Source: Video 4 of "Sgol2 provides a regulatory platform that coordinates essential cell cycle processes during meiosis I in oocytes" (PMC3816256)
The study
The authors use oocytes from Sgol2 knockout mice, inject mRNA for normal or point-mutant Sgol2, and film the first meiotic division to ask which parts of Sgol2 matter for chromosome behaviour.

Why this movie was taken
It shows one knockout (sgol2Δ/Δ) oocyte injected at the germinal vesicle (GV) stage with mRNA for N54A Sgol2, a coiled-coil substitution designed to weaken binding to the phosphatase PP2A. Companion movies show control, uninjected-Sgol2 knockout, and other Sgol2 versions. H2B-mCherry (red) marks chromosomes; GFP-MCAK (green) reports the location of MCAK, a microtubule-depolymerising kinesin. Single panel, two colours merged; each frame is a projection of a confocal z-stack. The methods give 8 to 16 sections, 1.5 or 2 µm apart, every 5 to 10 min for 12 to 14 h; the exact values for this movie are not stated. No clock or scale bar is visible in the frames supplied.

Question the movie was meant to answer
With N54A Sgol2 as the only Sgol2, where is GFP-MCAK over time, and how do the chromosomes move and become arranged?

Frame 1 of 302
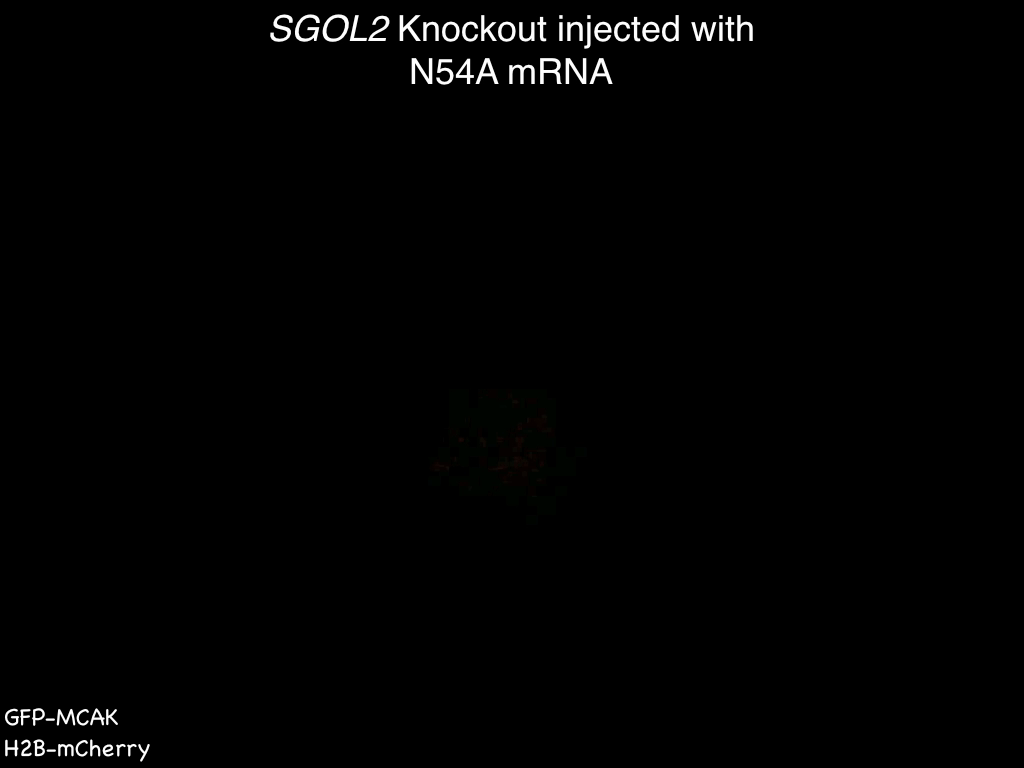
The system is a mouse oocyte about to undergo, or just starting, meiosis I. Its 20 bivalents, each a pair of homologues joined by chiasmata and cohesin, are normally released when the germinal vesicle breaks down. They are gathered by a spindle built without centrioles and, over several hours, aligned with sister kinetochores facing the same pole. Separase then cuts arm cohesin so that homologues part, while Sgol2 keeps PP2A at centromeres, which shields Rec8 cohesin there until meiosis II. Sgol2 also brings MCAK to centromeres, as shown in mouse spermatocytes lacking it (PMC2652116), and MCAK can loosen faulty microtubule attachments. Here the only Sgol2 is N54A, designed to bind PP2A poorly, so the movie asks whether MCAK loading and chromosome movement depend on that binding.

At this moment the chromatin lies within one restricted region of the oocyte, but nothing finer can be read. H2B-mCherry is barely above the dark background and broken up by video compression, so the apparent clumps need not be chromosomes. The stage is therefore a guess, probably around germinal vesicle breakdown. The faint GFP there fills fixed compression blocks, so it shows neither centromeric MCAK nor its absence.

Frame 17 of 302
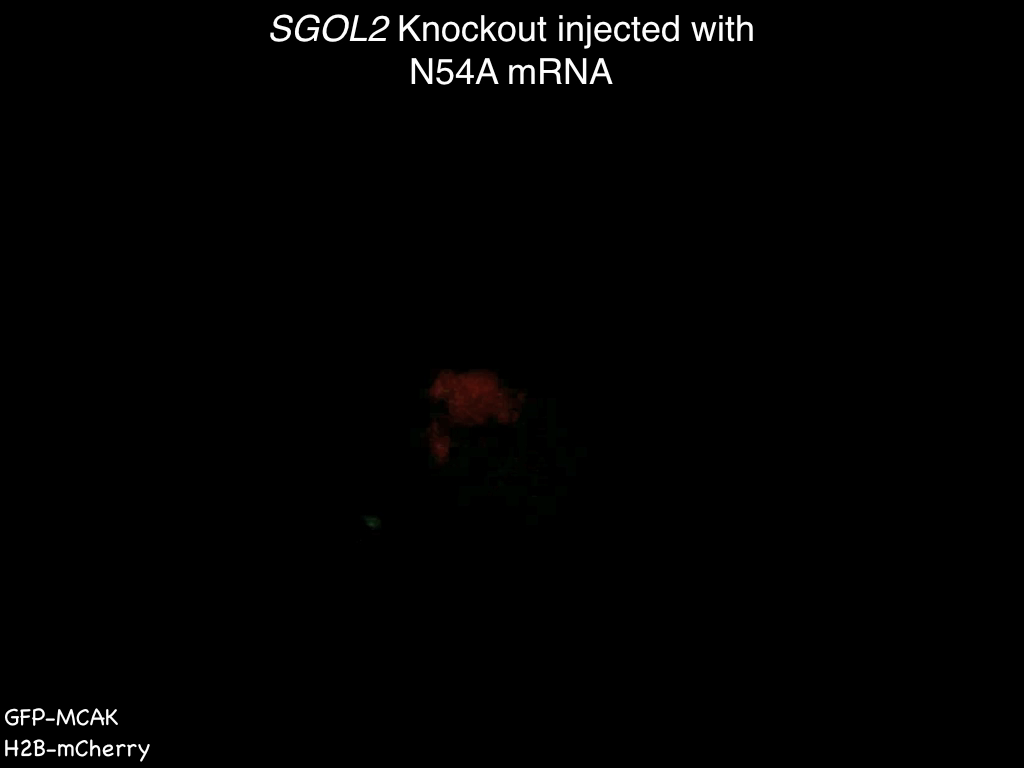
The bivalents are probably being gathered in early prometaphase, as condensed chromosomes and newly forming microtubules draw together after nuclear breakdown. The H2B-mCherry chromatin now forms one dense, irregular mass, with a smaller group just outside that lies somewhat closer to it than it did one acquisition earlier. This is not yet a metaphase plate, and no microtubule marker shows a spindle. The signal's rise could reflect compaction or more H2B-mCherry being translated, but the poorly encoded first frames leave this open. Some of the shift may be movement of the whole oocyte, since chromatin and a GFP spot move partly together.

GFP-MCAK forms no foci on the chromatin, where the signal is no more than the display's spill-over from H2B-mCherry. The one bright spot lies well away from it and might be an MCAK aggregate, a microtubule-organising centre or autofluorescence. Whether N54A Sgol2 loads MCAK remains undecided.

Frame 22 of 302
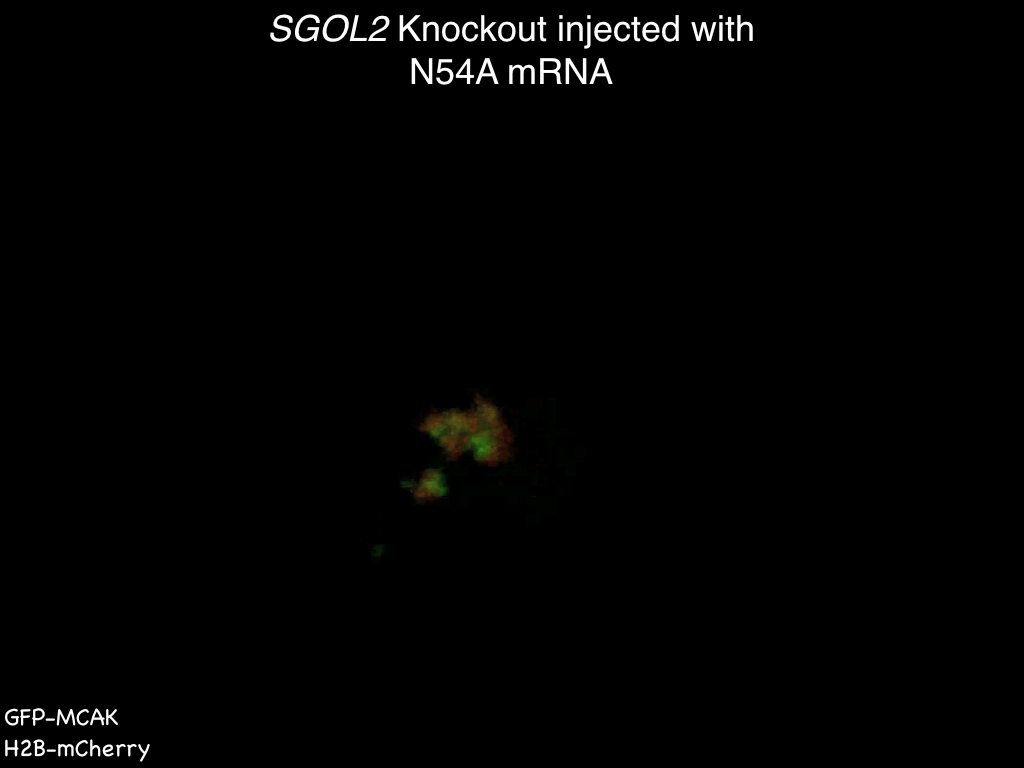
GFP-MCAK is now associated with the chromosomes: its signal overlaps both the main H2B-mCherry mass and the smaller outlying group, where there was none before. It is patchy, strongest along one side of the main mass, as expected if MCAK occupies some chromosome regions more than others. Clustered centromeres could give such patches, but so could binding along arms or out-of-focus overlap in a projection, and I cannot resolve paired foci on individual bivalents. N54A Sgol2 may therefore be supporting some MCAK loading, though this needs to persist and sharpen. More GFP-MCAK translation could also contribute, and the sudden onset spans a single acquisition.

The bivalents are still rearranging: the main mass has become lobed, and the small group has rounded up and moved slightly away from it, probably through prometaphase microtubule forces. Much of the displacement, however, belongs to the whole oocyte, because the distant GFP spot shifted the same way by about two-thirds as far as the main mass. Only the change of shape and the extra separation of the small group can be credited to the chromosomes. Gathering is not steady, and there is no plate.

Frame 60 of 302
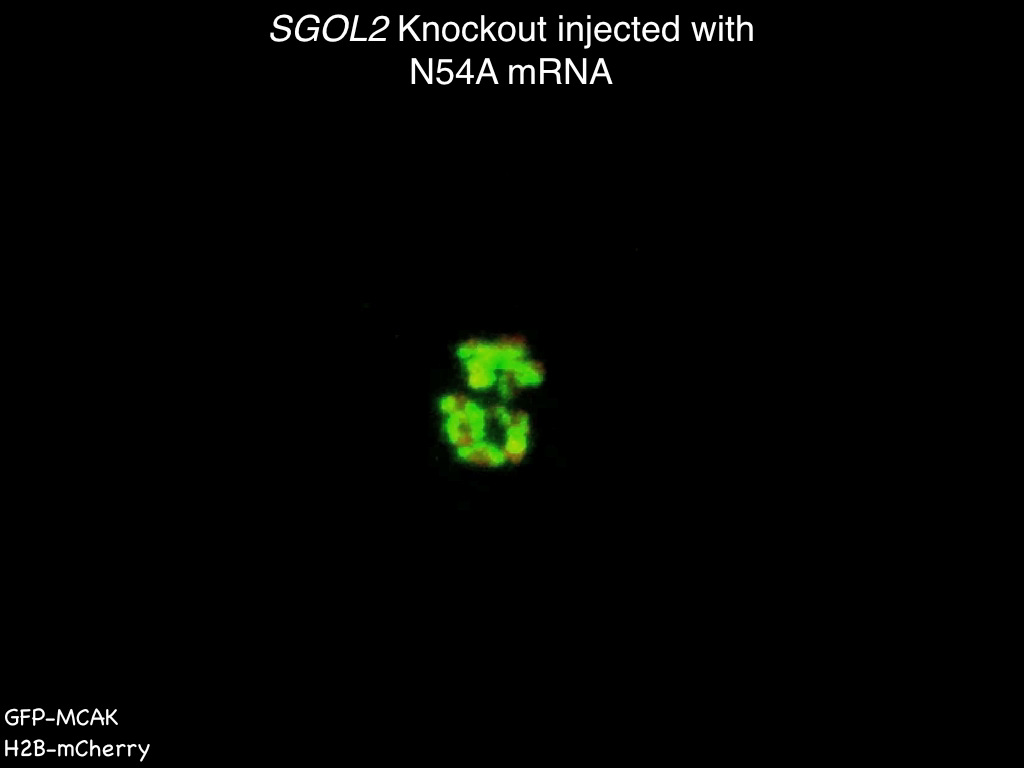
GFP-MCAK is now strongly associated with the chromosomes, so oocytes with N54A as their only Sgol2 can still place MCAK there. The signal has persisted and brightened as discrete foci on individual chromosomes, leaving some H2B-mCherry chromatin at the edges comparatively bare. That suggests concentration near centromeres, but the foci now merge, and arm binding or saturation in the projection could contribute. More GFP-MCAK translation may explain part of the rise, and only the companion movies can show whether loading is normal.

The bivalents are still in prometaphase. The outlying group first rejoined the main mass, then the chromosomes spread around a chromatin-poor centre, and they now form an open ring beside a denser cluster. In other mouse oocytes, microtubules push bivalents to the surface of the forming spindle in a ring-like belt; probably the same happens here, though no spindle is marked. The two groups remain close and unequal in form, which does not by itself indicate anaphase. The shared shift and partial return could be oocyte drift.

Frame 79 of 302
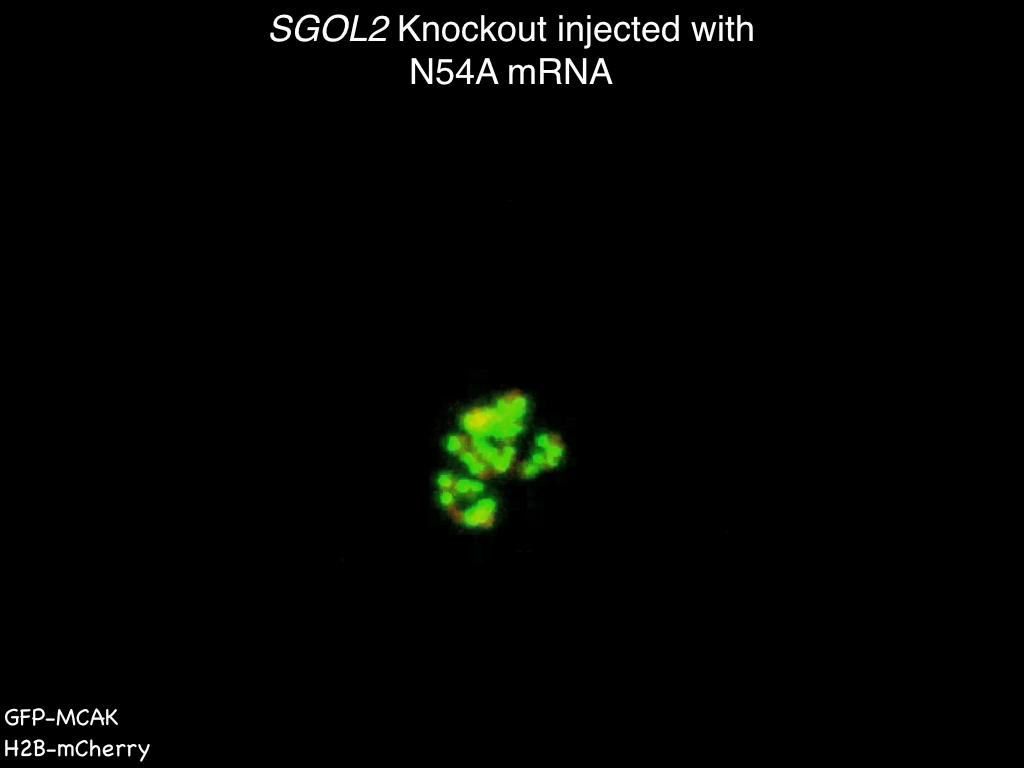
The bivalents are still in prometaphase, shuffling between groups rather than settling into a plate. The ring closed up and broke on one side, and part of it merged with the dense cluster. A small group, including chromosomes from the cluster's edge, then moved out to the side, while the rest of the ring pulled away as a separate patch. Because the groups exchange members, this is not homologues parting in anaphase. Changing microtubule attachments and motor forces on the arms probably drive it, though drift or rotation of the oocyte accounts for some of the shared shift. The chromatin-poor centre had lasted about six successive acquisitions before it closed, so a prometaphase belt remains a reasonable reading, in which bivalents travel over the surface of a still rounded spindle toward its rim (PMC12457643). Without a spindle marker, a chance arrangement cannot be excluded.

GFP-MCAK stays on the chromosomes throughout. Where they have spread, it resolves into rounded foci with barer H2B-mCherry chromatin beside them, which strengthens the case for centromere-near loading with N54A Sgol2. Whether that MCAK is active, or this reshuffling abnormal, cannot be judged yet.

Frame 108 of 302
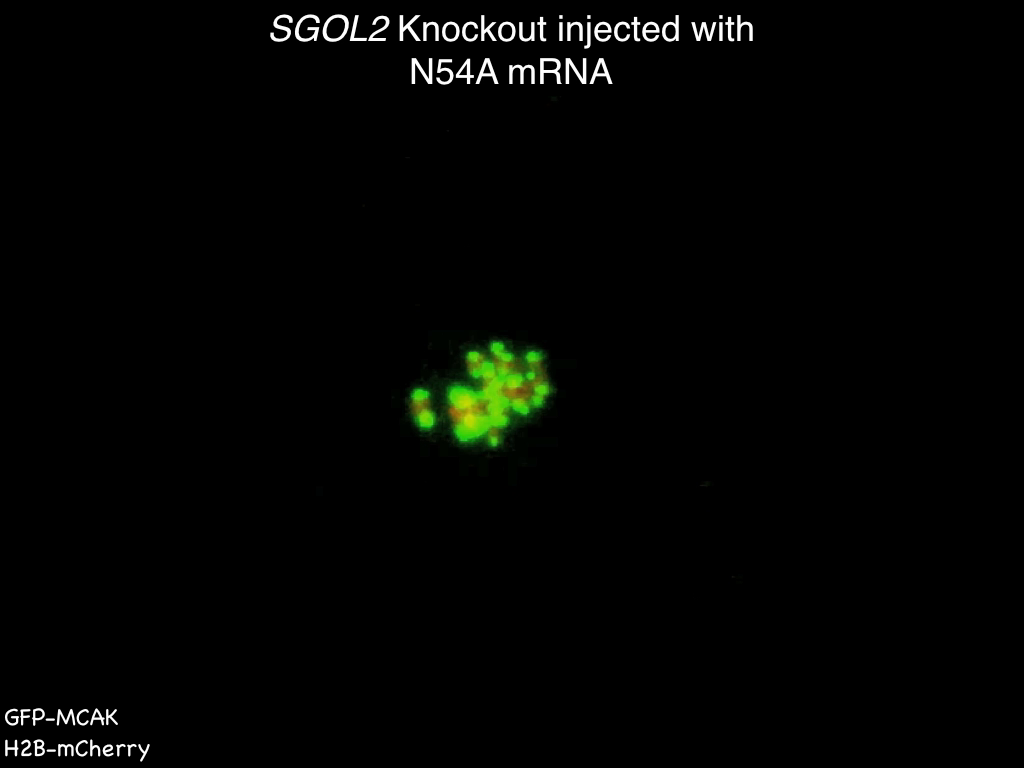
The bivalents are still in prometaphase, but they are drawing together. The separate groups merged first, then the mass shortened and became more compact, with one bivalent left outside. That bivalent came from the edge of the mass and has stayed apart, while another that jutted out was later drawn back in. Microtubule pulling and changing attachments probably drive both movements. The mass is not yet an even plate, and without a spindle marker I cannot tell whether the outlier is near a pole or simply late to align.

GFP-MCAK now sits as two foci at opposite ends of the outlying bivalent, with barer H2B-mCherry chromatin between them. Mouse chromosomes have their centromeres near one end, so this is the pattern expected for the two homologous centromere regions, and it makes general arm binding unlikely. N54A Sgol2 is therefore compatible with MCAK loading there. The linking chromatin suggests the homologues are still joined, possibly under tension, rather than in anaphase.

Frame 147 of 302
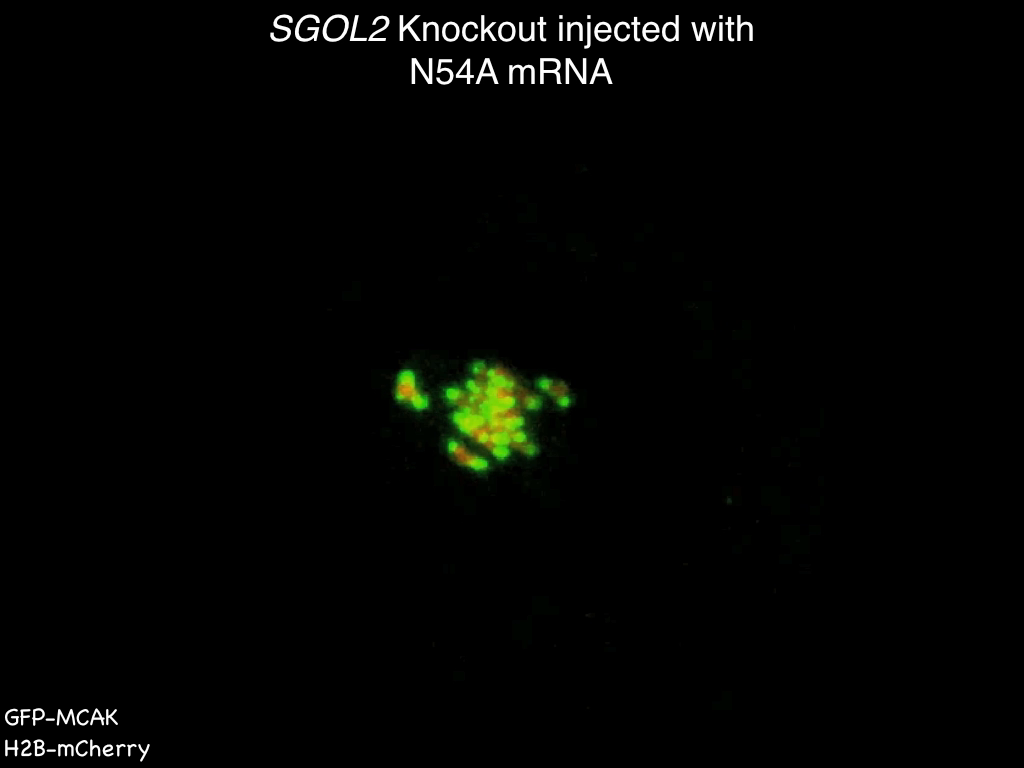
The bivalents are still in prometaphase, trading places around a central mass rather than holding alignment. The outlier of the last note kept its distance at first, then came to lie close against the mass. A different bivalent left the mass's edge and moved steadily outward, and it is now the isolated one on that side. Another separated on the opposite side, while two that had jutted out were drawn back. Because individuals move both ways, attachments are probably being made, lost and remade. The remaining mass has tightened and may be the start of a plate with unaligned bivalents on either side, but without a spindle marker its axis is unknown.

GFP-MCAK now marks both ends of several peripheral bivalents, with H2B-mCherry chromatin between, so the centromere-near pattern is not peculiar to one chromosome. Homologues therefore still appear joined. N54A Sgol2 supports this loading or at least permits it, yet MCAK's presence has not brought full alignment so far; whether that is abnormal or merely early needs the companion movies.

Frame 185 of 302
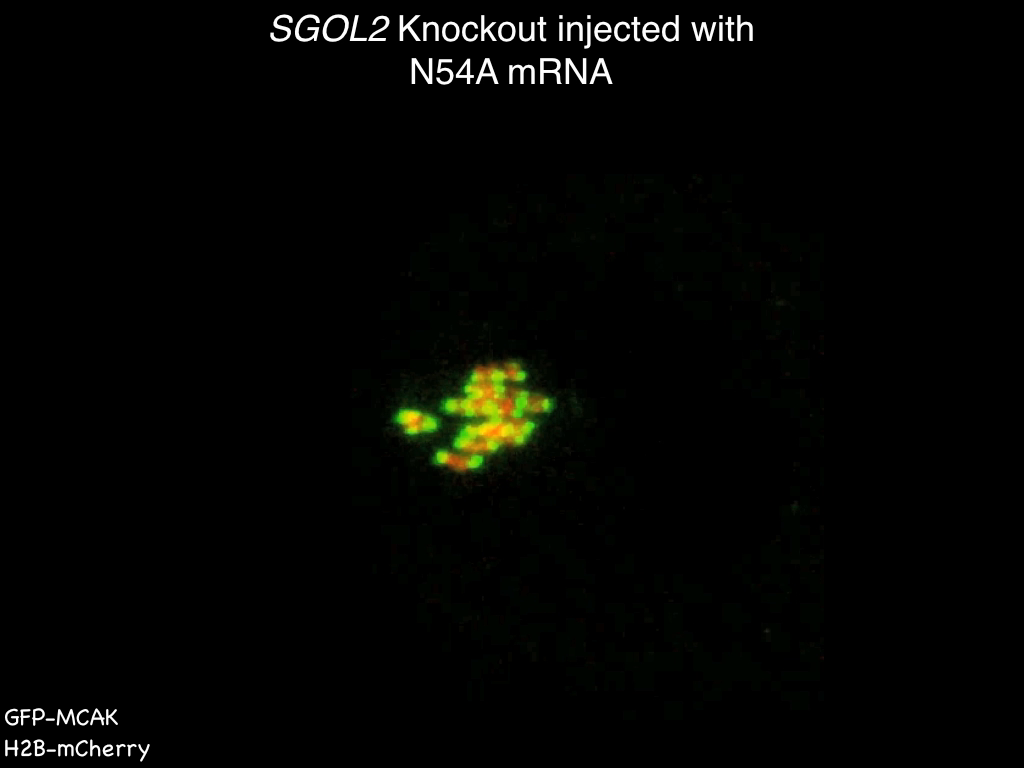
The bivalents are now congressing and probably bi-orienting, so the oocyte is nearing a metaphase I arrangement without completing it. The outlier on the far side was drawn back into the mass first. The mass then lengthened into a loose plate in which many bivalents lie roughly parallel, with GFP-MCAK foci at opposite ends and H2B-mCherry chromatin between. That is expected if homologous kinetochores are pulled toward opposite poles while chiasmata still hold them, and it lets me infer a spindle axis running across the plate, though no spindle is marked.

The other outlier stayed apart and turned until its long axis roughly matched the plate bivalents; it lies toward the presumed pole on its side. Alignment is also not fixed: one bivalent came to jut from the opposite face, and the plate has ended more skewed.

GFP-MCAK therefore persists near centromeres with N54A Sgol2 as bivalents align. It looks weaker beside H2B-mCherry mainly because the H2B-mCherry signal grew by about a third over this interval, probably from continued translation, while the chromosomal GFP-MCAK signal stayed nearly level. There is no clear unloading, although the brightest GFP foci are close to the display limit and could hide a small change.

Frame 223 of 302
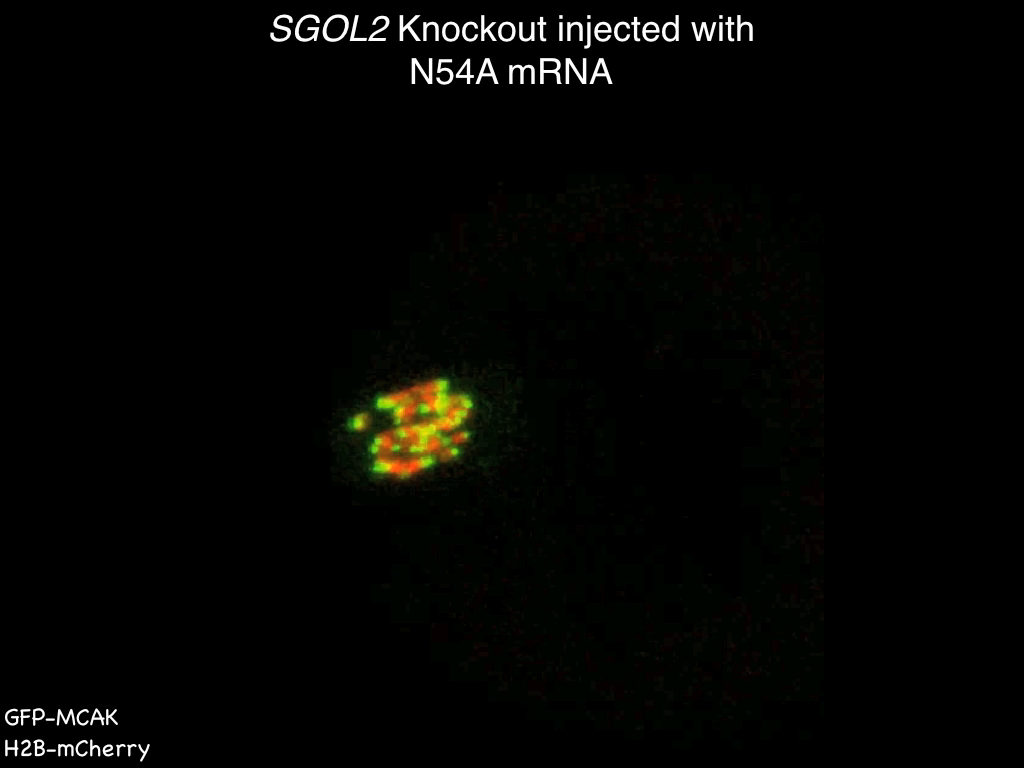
The oocyte reaches metaphase I in this interval and, by the end, may be approaching anaphase. The last outlying bivalent returned to the plate within two acquisitions and joined it, so it was late to align rather than permanently misattached. All visible bivalents then formed one compact plate, many with GFP-MCAK foci at both ends. N54A Sgol2 is thus compatible with alignment as well as centromere-near MCAK. An oocyte given normal Sgol2 also has bivalents that stray from the plate and return, so a late outlier is not in itself a defect of N54A.

The plate later became notched, then the whole set shifted quickly along the presumed spindle axis. A little over half of that shift belongs to the oocyte as a whole, whose outline moved the same way. The rest took the chromosomes closer to the cortex, from about 0.6 to 0.7 of the oocyte's radius, as expected of spindle migration, which is usually actin-driven. Several bivalents now look stretched, and a small piece with GFP-MCAK and little H2B-mCherry lies poleward. It could be a homologue or chromatid released early, or a bivalent seen end-on. The new gap runs along the axis, not across it, so homologues have not visibly parted as two sets.

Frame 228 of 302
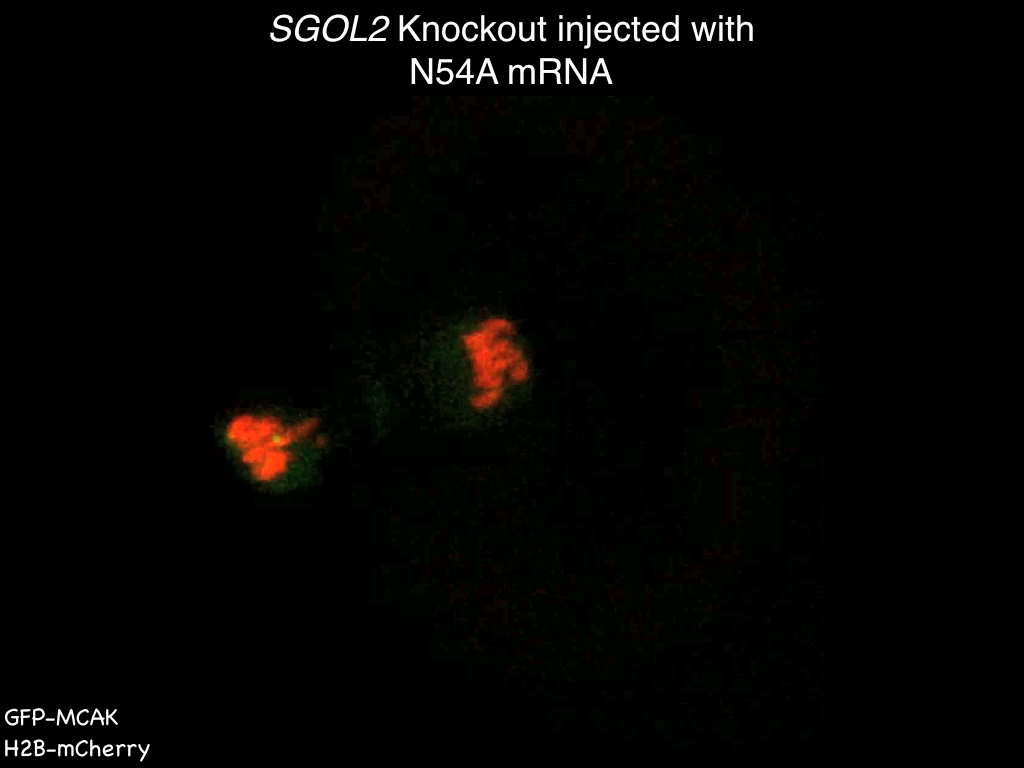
The oocyte has gone through anaphase I between one acquisition and the next: the homologues have parted, so separase has presumably cut arm cohesin and released the chiasmata. The plate has become two H2B-mCherry sets that moved far apart along the bivalents' long axis, confirming the spindle axis I inferred. The outer set lies at or beyond the faintly outlined oocyte edge and is probably entering the first polar body, though no membrane is marked. A few chromosomes or arms trail from it toward the inner set, but no continuous bridge links the two.

GFP-MCAK has almost vanished from the chromosomes, leaving a spot or two on the outer set, a haze on the inner side of each and a very faint band midway between them. Such an abrupt loss suggests release from centromeres at anaphase rather than bleaching. It is not peculiar to N54A, since the foci are also lost around anaphase in the control oocyte and in one given normal Sgol2. In mouse spermatocytes SGOL2 and MCAK likewise leave centromeres at the end of meiosis I (PMC2652116), so removal of Sgol2 may be the cause; Sgol2 itself is not marked here.

N54A Sgol2 therefore permits homologue separation. Whether weak PP2A binding leaves centromeric cohesin unprotected is still open, because I cannot distinguish paired sisters from single chromatids in these dense sets.

